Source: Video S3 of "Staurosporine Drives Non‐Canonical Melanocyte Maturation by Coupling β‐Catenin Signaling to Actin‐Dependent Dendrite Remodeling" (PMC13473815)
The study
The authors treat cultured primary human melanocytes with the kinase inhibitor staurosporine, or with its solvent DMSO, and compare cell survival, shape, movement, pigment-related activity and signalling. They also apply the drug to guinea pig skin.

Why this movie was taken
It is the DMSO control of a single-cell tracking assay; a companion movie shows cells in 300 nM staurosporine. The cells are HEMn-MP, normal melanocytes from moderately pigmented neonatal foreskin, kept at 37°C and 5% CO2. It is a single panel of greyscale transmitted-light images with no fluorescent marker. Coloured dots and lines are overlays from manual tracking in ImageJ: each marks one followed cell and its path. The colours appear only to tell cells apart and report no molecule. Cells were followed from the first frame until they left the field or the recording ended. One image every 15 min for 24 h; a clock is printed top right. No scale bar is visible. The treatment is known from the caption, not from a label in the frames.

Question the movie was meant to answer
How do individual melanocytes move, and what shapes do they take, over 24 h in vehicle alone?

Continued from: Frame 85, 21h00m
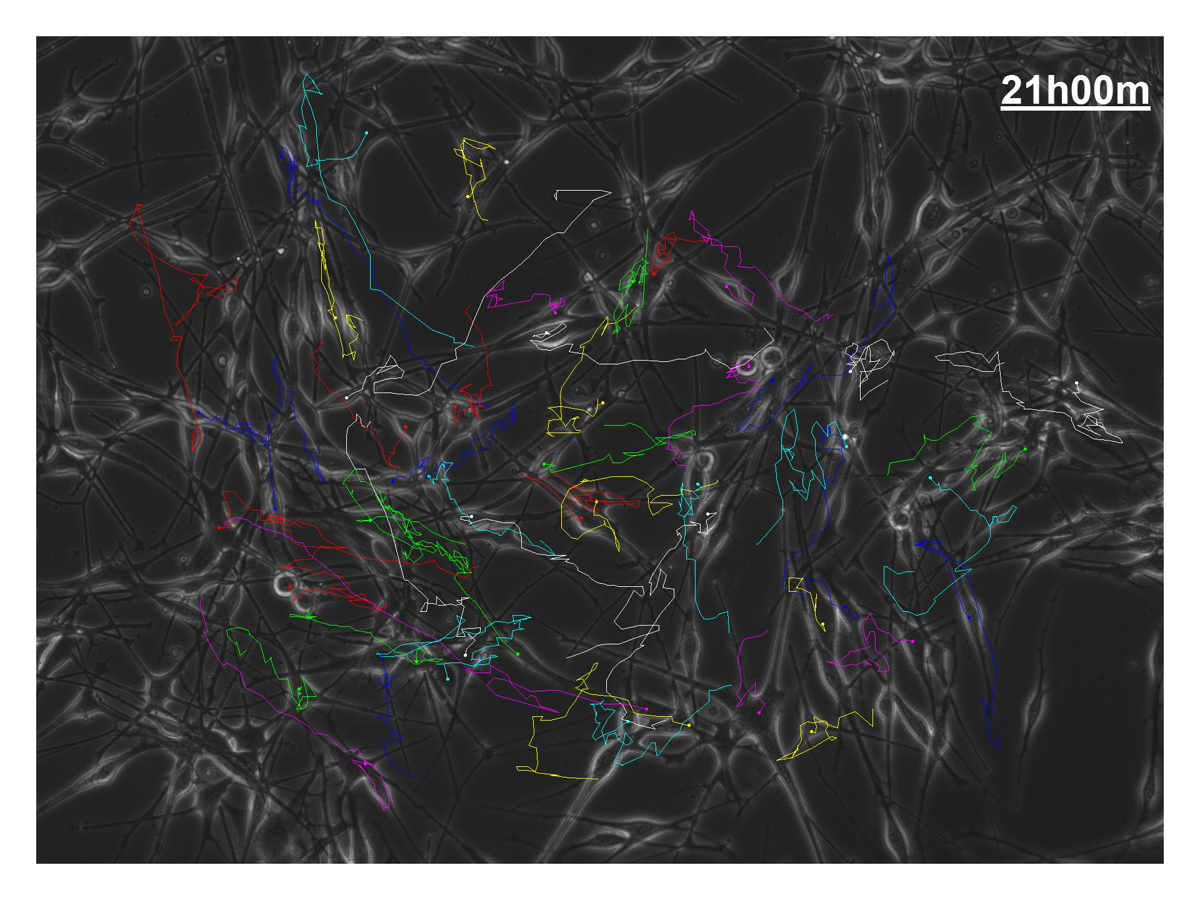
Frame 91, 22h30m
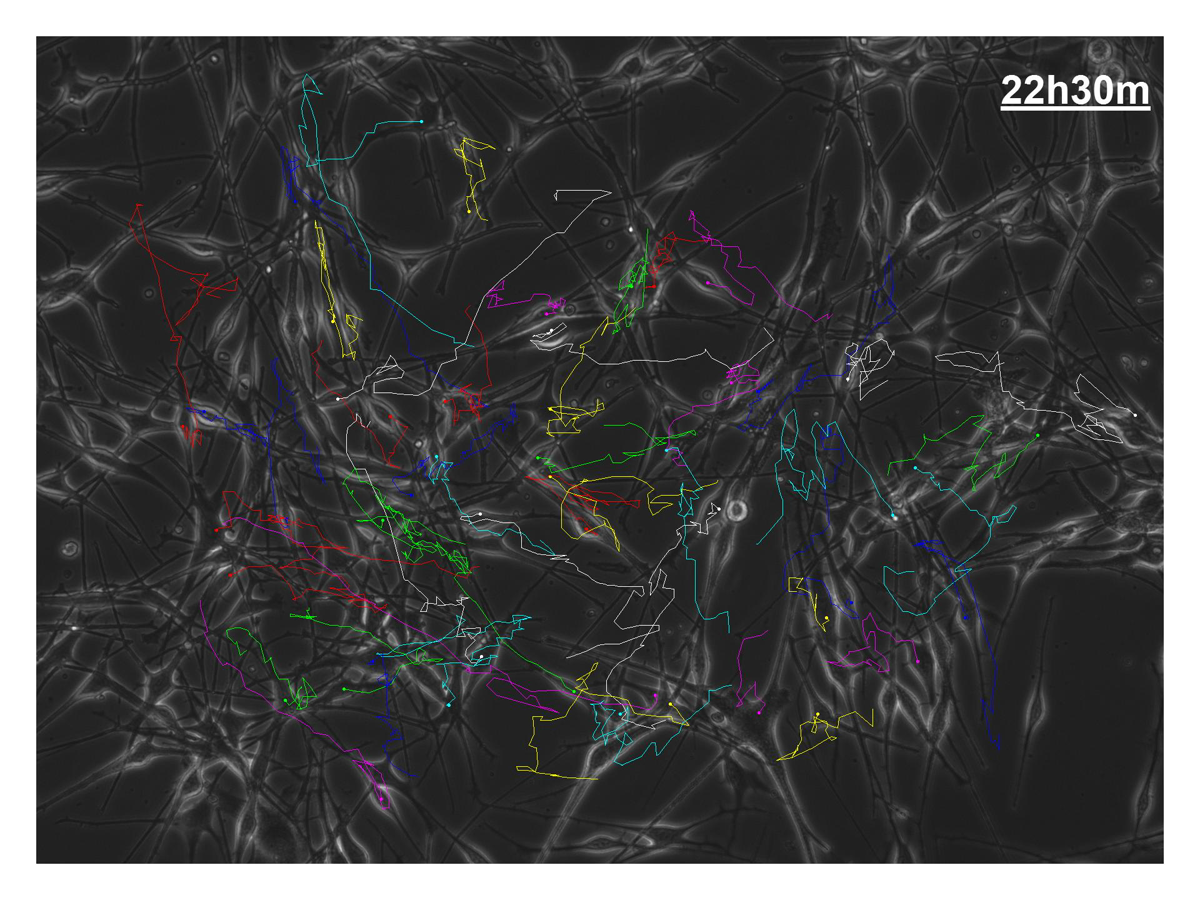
Sister melanocytes re-adhere at quite different rates, from minutes to well over half an hour. Right of the centre, the untracked daughter loses its round outline by 21h15m and its tracked sister by 21h30m. Beside the right-hand cluster the slower sister is still round at 21h15m and flat by 21h30m. The small body left from the division below the first shifts sideways while still a sphere and loses its round shape only by 22h00m. A tracking marker jumps onto it, so that step records marker reassignment, not crawling.

Just beneath, a thick spindle is a sphere at 21h30m and two knobbly, touching bodies at 21h45m, as in cytokinesis with cortical blebbing. One round body remains through 22h30m; its sister has probably spread. Slow adhesion or detachment could explain this holdout. Another melanocyte, at an upper-right junction, has become compact, fate open.

Meanwhile, one cell runs diagonally along processes to the right-hand cluster and slows there, while another at upper left resumes its advance around an open gap. Most bodies stay nearly parked, so brief runs still coexist with proliferation.

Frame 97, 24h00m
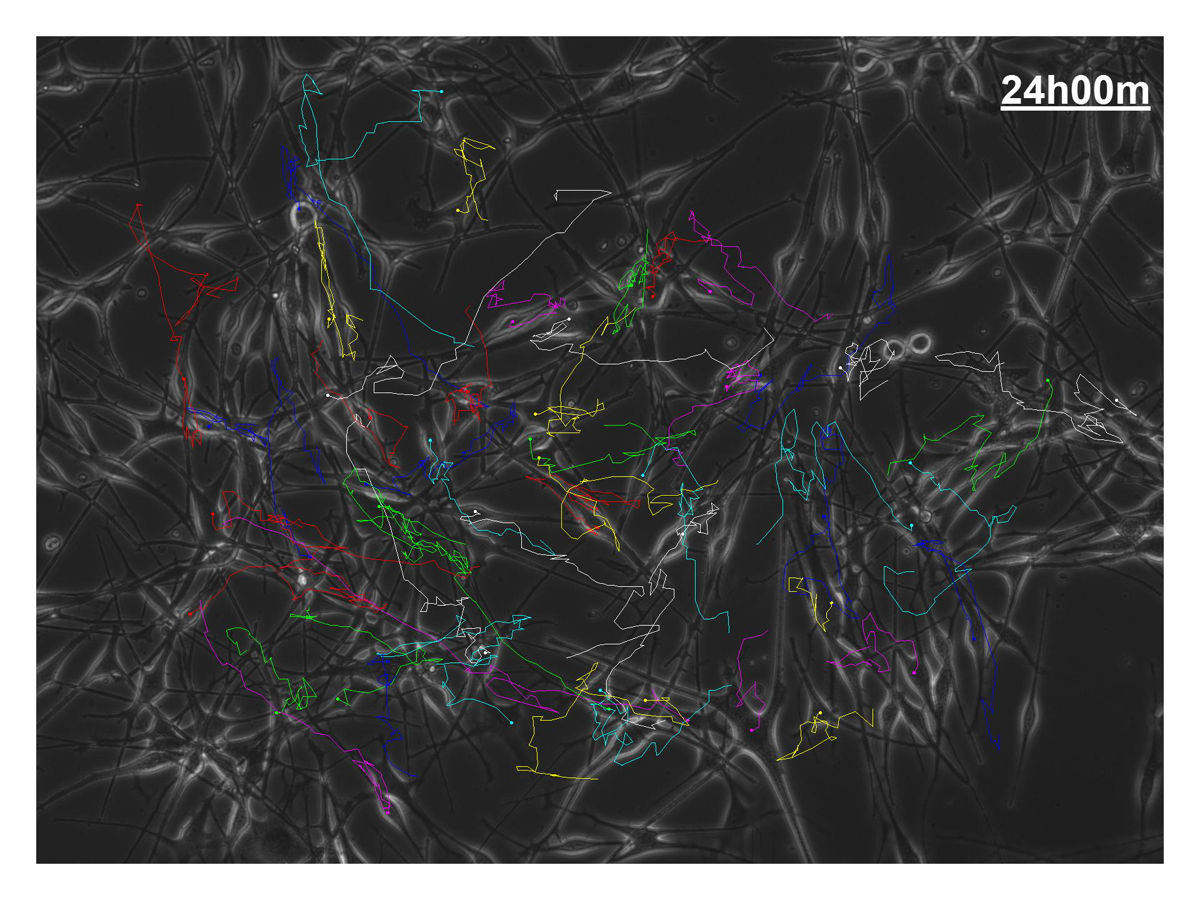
The vehicle-treated melanocytes are still dividing as the recording ends. The clearest case lies between the main right-hand bundles: a cell still elongated at 23h15m is a sphere at 23h30m and two equal daughters at 23h45m, both still rounded at 24h00m. Giving up its processes so quickly probably reflects mitotic adhesion release and cortical tension; in other cells the kinase CDK1 triggers that release [PMC9106588]. In the left bundle another cell is round at 23h00m and two touching daughters at 23h15m; one has lost its round outline by 23h30m, while its sister stays round, fading, until about 24h00m. At upper left, a tracked cell is a sphere at 24h00m, its fate cut off.

The earlier holdout daughter loses its sphere by 22h45m and a flat cell lies at its place by 23h00m, so it most likely re-adhered late. A compact cell at an upper-right junction is gone by 23h00m, when a rounded, blebbing cell appears farther up, probably the same, loosened cell. At the field edge it appears as two touching bodies by 23h45m and the lower one is spreading by 24h00m, so it probably divided too.

Brief runs at upper left and far right soon stall. Over 24 h, these melanocytes mostly keep their elongated shapes, shuttle along processes with frequent reversals, and round up mainly to divide.

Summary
Cultured human melanocytes combine long, adherent processes with mobile cell bodies. From other work, microtubules support the processes, while actin assembly, actomyosin contraction and adhesion turnover move the cell; none of these is labelled here. At 0h00m most cells are spindles, with some compact or round. Several round cells flatten by 0h15m–0h30m, and the broadened ones narrow again by 0h45m, perhaps recovering from handling. By 3h45m a denser network of processes has formed, and bodies slide along it in both directions. They run, park and retrace their routes through 24h00m, probably as dominance shifts between opposite protrusions. From about 7h00m, cells repeatedly become spheres for some 15–30 min, form touching pairs and respread, roughly thirty probable divisions in the field, several of them in tracked cells (10h30m–10h45m, 16h30m, 17h45m, 19h15m, 21h00m). Clear pairs appear at 8h30m, 11h00m, 16h30m, 19h15m and 23h45m. Some daughters re-elongate within about half an hour, while others stay round longer. The population thus keeps its branched, elongated form while moving and dividing; a few rounded cells have unresolved outcomes. No division was found before 7h00m, perhaps a delay after handling.

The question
The movie answers this clearly in kind, but only partly in quantity. In vehicle, melanocytes are mainly spindles with two or more long processes, and they move mostly along their own axis or along neighbours' processes. Movement is episodic and often reversed: by 11h45m and 24h00m many paths are tight back-and-forth tangles, while a few cells travel far. Rounding is brief and usually mitotic (8h30m, 16h30m, 23h45m). Without a scale bar I cannot give speeds in physical units, and some track steps reflect marker re-centring, reassignment or division. Crowding hides fine processes. This control alone cannot show what staurosporine changes; that needs the companion movie.

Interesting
First, sister melanocytes often re-adhere at different rates, as at 12h15m–13h00m, 14h30m–15h00m, 19h45m and 21h00m–22h30m. Unequal adhesion inheritance or local crowding could explain this. I am fairly confident of the delay, not its cause; labelled paxillin and a nuclear marker, with sisters followed on isolated and crowded substrate, would test it.

Second, process bundles act as two-way tracks (3h45m–6h15m), and runs often stall or reverse at junctions (10h00m–11h45m). Cells might follow neighbours' membranes, deposited matrix or aligned adhesions. The alignment is clear, the guidance only probable; micropatterned lines, sparse plating and blocking of integrins or of E- and N-cadherin, both of which cultured normal melanocytes express [PMC3668138], would separate these.

Third, some cells become compact and then respread without visible daughters, notably at the crossing between about 5h00m and 7h15m. Over two hours is far longer than the 15–30 min that dividing cells here spend as spheres, which favours a contractile episode that resets polarity over an unresolved division. My confidence is moderate; a histone and cell-cycle reporter, with ROCK or myosin II inhibition, would distinguish them.

